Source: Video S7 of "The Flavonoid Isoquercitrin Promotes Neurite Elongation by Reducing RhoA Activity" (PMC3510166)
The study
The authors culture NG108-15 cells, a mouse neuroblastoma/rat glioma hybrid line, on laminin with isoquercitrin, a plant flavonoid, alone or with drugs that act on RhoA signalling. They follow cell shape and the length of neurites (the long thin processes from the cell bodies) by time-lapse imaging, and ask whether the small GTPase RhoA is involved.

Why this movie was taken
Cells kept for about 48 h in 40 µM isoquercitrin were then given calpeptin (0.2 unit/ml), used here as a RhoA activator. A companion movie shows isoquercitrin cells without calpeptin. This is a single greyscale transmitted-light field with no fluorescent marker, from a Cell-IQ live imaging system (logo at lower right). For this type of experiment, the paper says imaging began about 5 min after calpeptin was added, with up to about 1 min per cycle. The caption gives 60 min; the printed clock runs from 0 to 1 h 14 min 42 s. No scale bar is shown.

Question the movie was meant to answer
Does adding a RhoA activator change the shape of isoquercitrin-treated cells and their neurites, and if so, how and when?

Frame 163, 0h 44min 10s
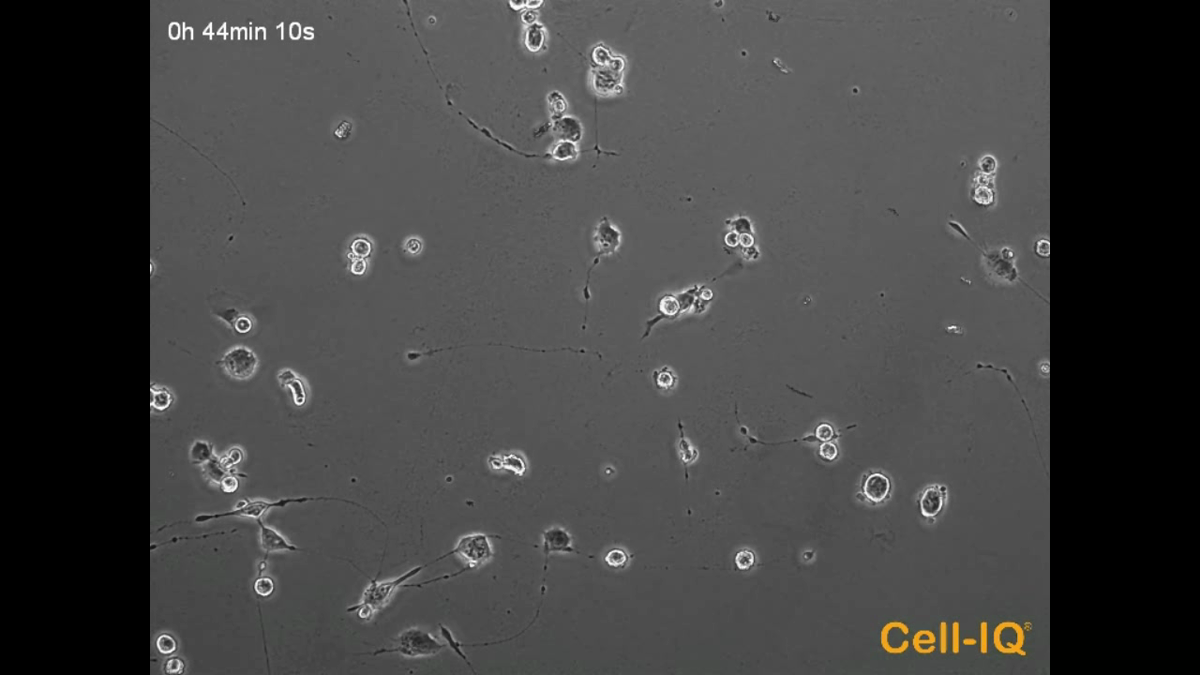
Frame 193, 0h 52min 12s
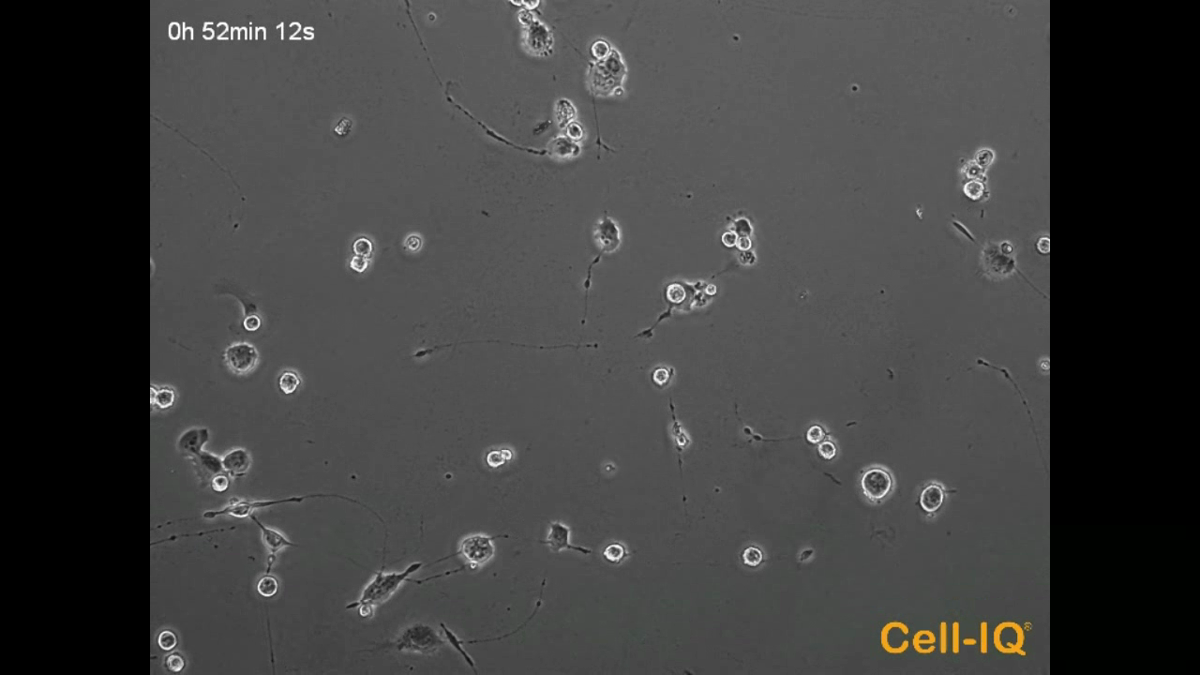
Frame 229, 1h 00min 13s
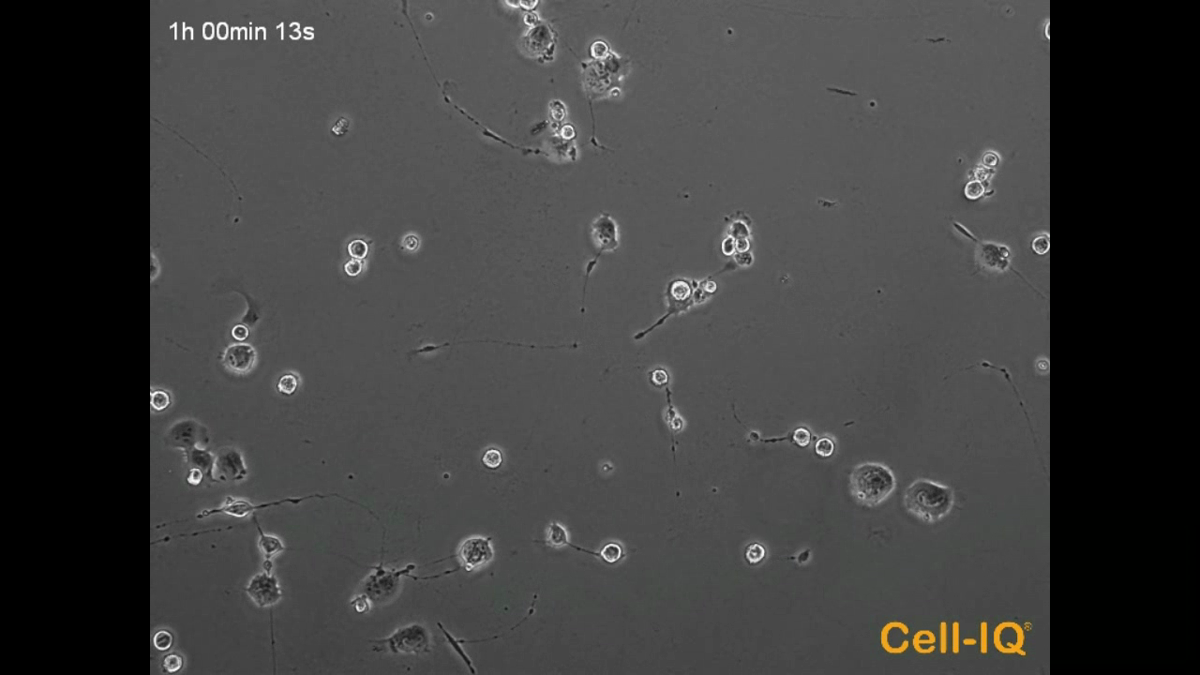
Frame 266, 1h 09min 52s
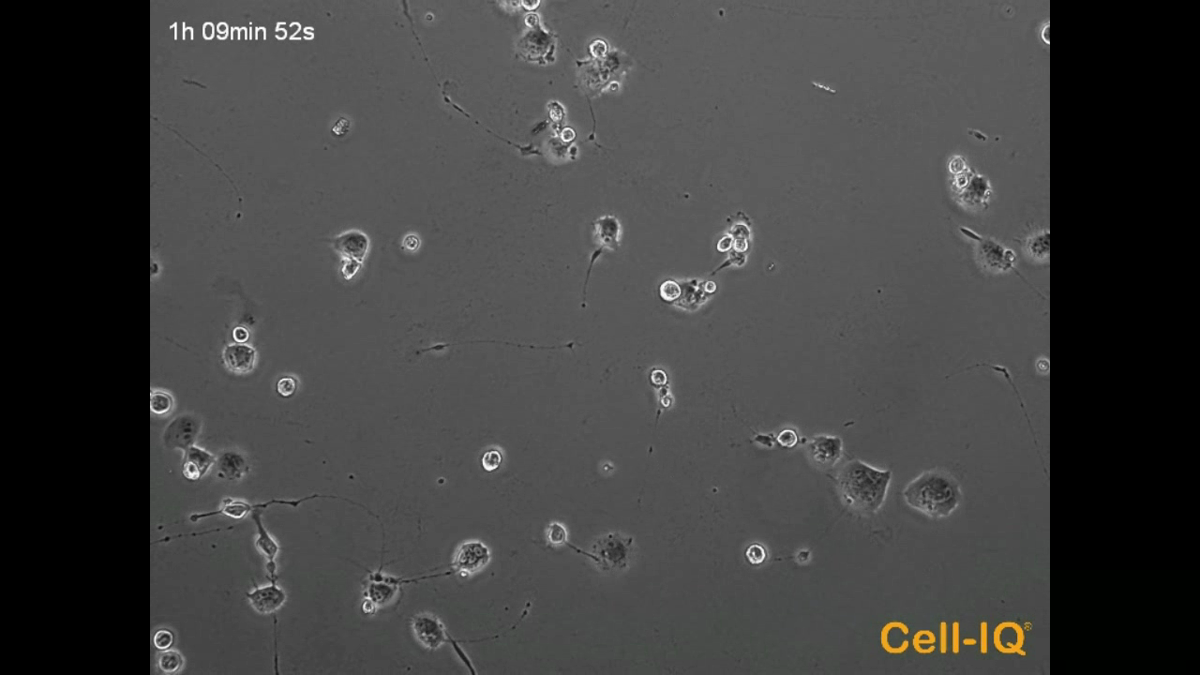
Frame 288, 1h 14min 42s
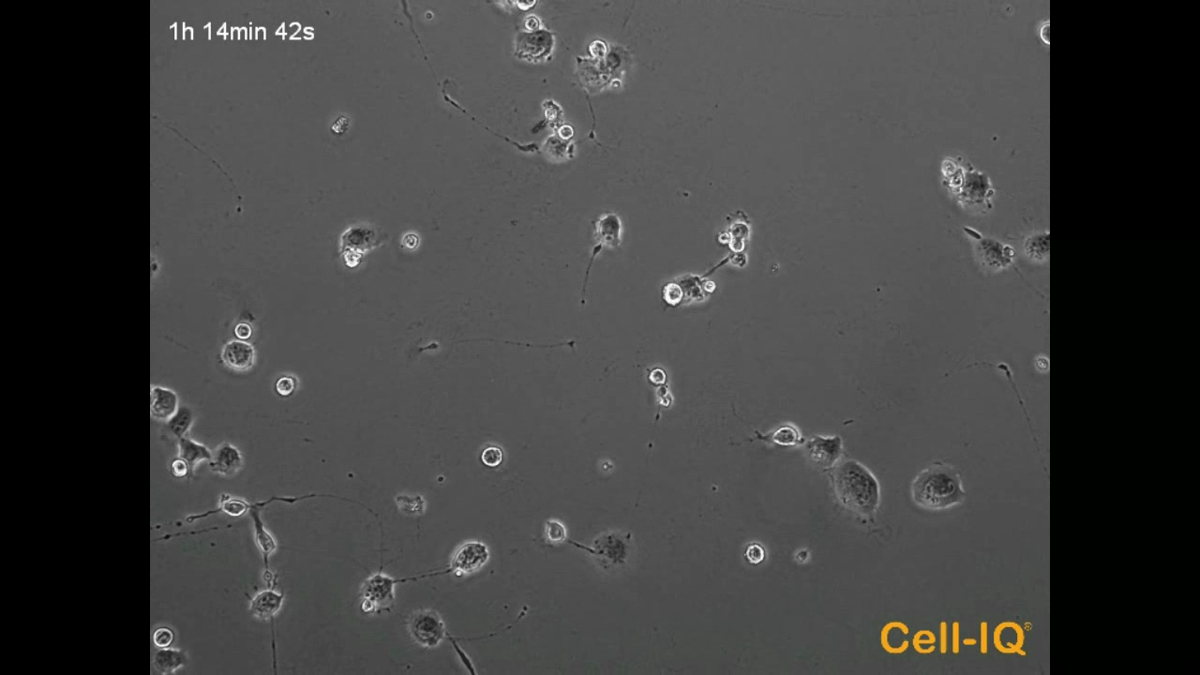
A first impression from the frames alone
A rounded cell appears to reclaim the process it had left behind and rebuild polarity along it. Seen: from about 46 to 57 min a gap separates the branch-point bulb and its short tail from the spheres. At 58 min 37 s a thick, continuous dark process joins bulb and left sphere. That sphere then moves toward the bulb, which broadens, and by 1 h 14 min 42 s the cell is spindle-shaped along the same line. The notes describe the process as left behind and do not mention the renewed link. Inference: either the cell grew back onto its remnant and fused or adhered, or a tether too thin to see refilled with cytoplasm. Both would make old neurite material a guide for recovery.

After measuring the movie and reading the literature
Rounded cell thickens a thread it never lost
In one cell that had rounded up after the drug, a very thin thread still joined it to an old branch, and within about three minutes that thread thickened from the cell outward and the cell moved along it, so it did not visibly break off and rejoin.

This report rests on one event in the only calpeptin movie. Transfer of cytoplasm, membrane continuity and RhoA state were not tested and need labels.

The first reader saw a rounded cell separated by a gap from a hooked neurite branch, then joined to it by a thick process. The thick process is real; the gap is not. At full resolution a fine line joins branch bulb and sphere before the event. Against empty bands of the same field it stands out along 94-100% of its length in 10 of 11 images and 88% in the other, with no break longer than 3 pixels. Two cruder measures could not separate its weakest points from background, so a break below resolution remains possible. Re-joining across the visible gap is refuted.

Between 57 min 01 s and 1 h 00 min 13 s the thread's integrated darkness rises from 1.5 to 15.6 while its length falls only from 34 to 27 pixels. The darkening starts at the cell side and reaches the bulb one image later; the bulb darkens less as this happens, so some material may come from it. Two other threads did not darken at that time, which excludes a focus or gain change. Cell and bulb then approach each other, beyond field drift. The best reading is that cell material entered or advanced along an attached, thinned process. Neighbours re-spread from about 57 min, which fits waning contractility but does not prove it.

Two parts of the story weaken. Ownership: from frame 68 the line passes above the cell that first sat at the branch and continues to a second cell, probably the sphere that later moves. Guidance: of 5 threads measured, 3 thickened and 2 did not; only this one did so abruptly, and one tethered sphere spread radially. In S6, without calpeptin, a small body also travels along a thin process.

The source text and Figures 5, 6 and S3 show retraction, which Methods call reversible, but no tether or refilling. Regrowth along neurite remnants is already named as an outcome in an NG108-15 paper, and respreading along retraction fibres is established after mitosis. What is left is a single timed example, and a caution that some neurite length scored as lost may persist as thin processes.

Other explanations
1) Regrowth across a true gap with fusion or adhesion: refuted for the visible gap; about 5%, because a sub-resolution break cannot be excluded.
2) Passive thickening by shortening: length down 20%, darkness up about tenfold; about 5% as main cause, though it may add later.
3) Late retraction, with bulb material pulled back to the cell: the ends converge and the bulb loses darkness, but thickening starts at the cell side; about 15% as the whole story.
4) Remnant as a general guide of polarity: not shown. 3 of 5 threads thickened, but a tethered sphere at x about 615 re-spread radially while its thread thinned, and a protrusion of the central cluster was withdrawn. Random direction was not tested over many cells.
5) Wrong owner: from frame 68 the line passes above the cell first seated at the branch and reaches the cell sliding in from upper right, which is probably the sphere that later moves. 'Reclaiming what it had left behind' may therefore be wrong on ownership: either the hooked branch was always its neurite crossing the other cell, or two neurites were joined.
6) Focus or gain change: rejected.

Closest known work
Nearest: PMC3705140 (opened). NG108-15 growth cones; its introduction, after citing Halloran and Kalil 1994, lists re-growth along neurite remnants (retraction fibres) as a fate after retraction. Same cell line and idea; differs in concerning growth cones, not a whole rounded cell after calpeptin. Left as new: one timed example of a rounded cell thickening a persistent thread from the soma side.
PMC7614879 (opened): daughter cells respread along retraction fibres after mitotic rounding. Same logic; epithelial cells, mitosis.
PMC10165398 (opened): interphase cells rounding downstream of ROCK leave retraction fibres. Explains the thread; no guided respreading shown.
PMC6890775 (opened): N2a neurites retract under blue light, some leave residue, about 50% regrow unstimulated. Similar reversibility; no refilling of a thread in the passages read.
PMC7255869 (not opened, search result only): axonal fusion in C. elegans, the true rejoining case, not seen here.

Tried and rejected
Darkest-pixel-per-column continuity test: minima overlapped background. Minimum-cost path: ends in the bright halo gave negative minima. Both did not support continuity on their own and were replaced by local ridge contrast with empty-band nulls, so the continuity result depends on that better-suited measure plus the images. A check: the 'long remnant' line was misplaced and read 0.0 although a process is visible nearby, so it is discarded; one empty strip read 0.435 in a single image (frame 243), likely floating debris. Drift checked with debris; copied frames not counted as independent. Two searches on soma refilling of thin neurites gave no direct match.

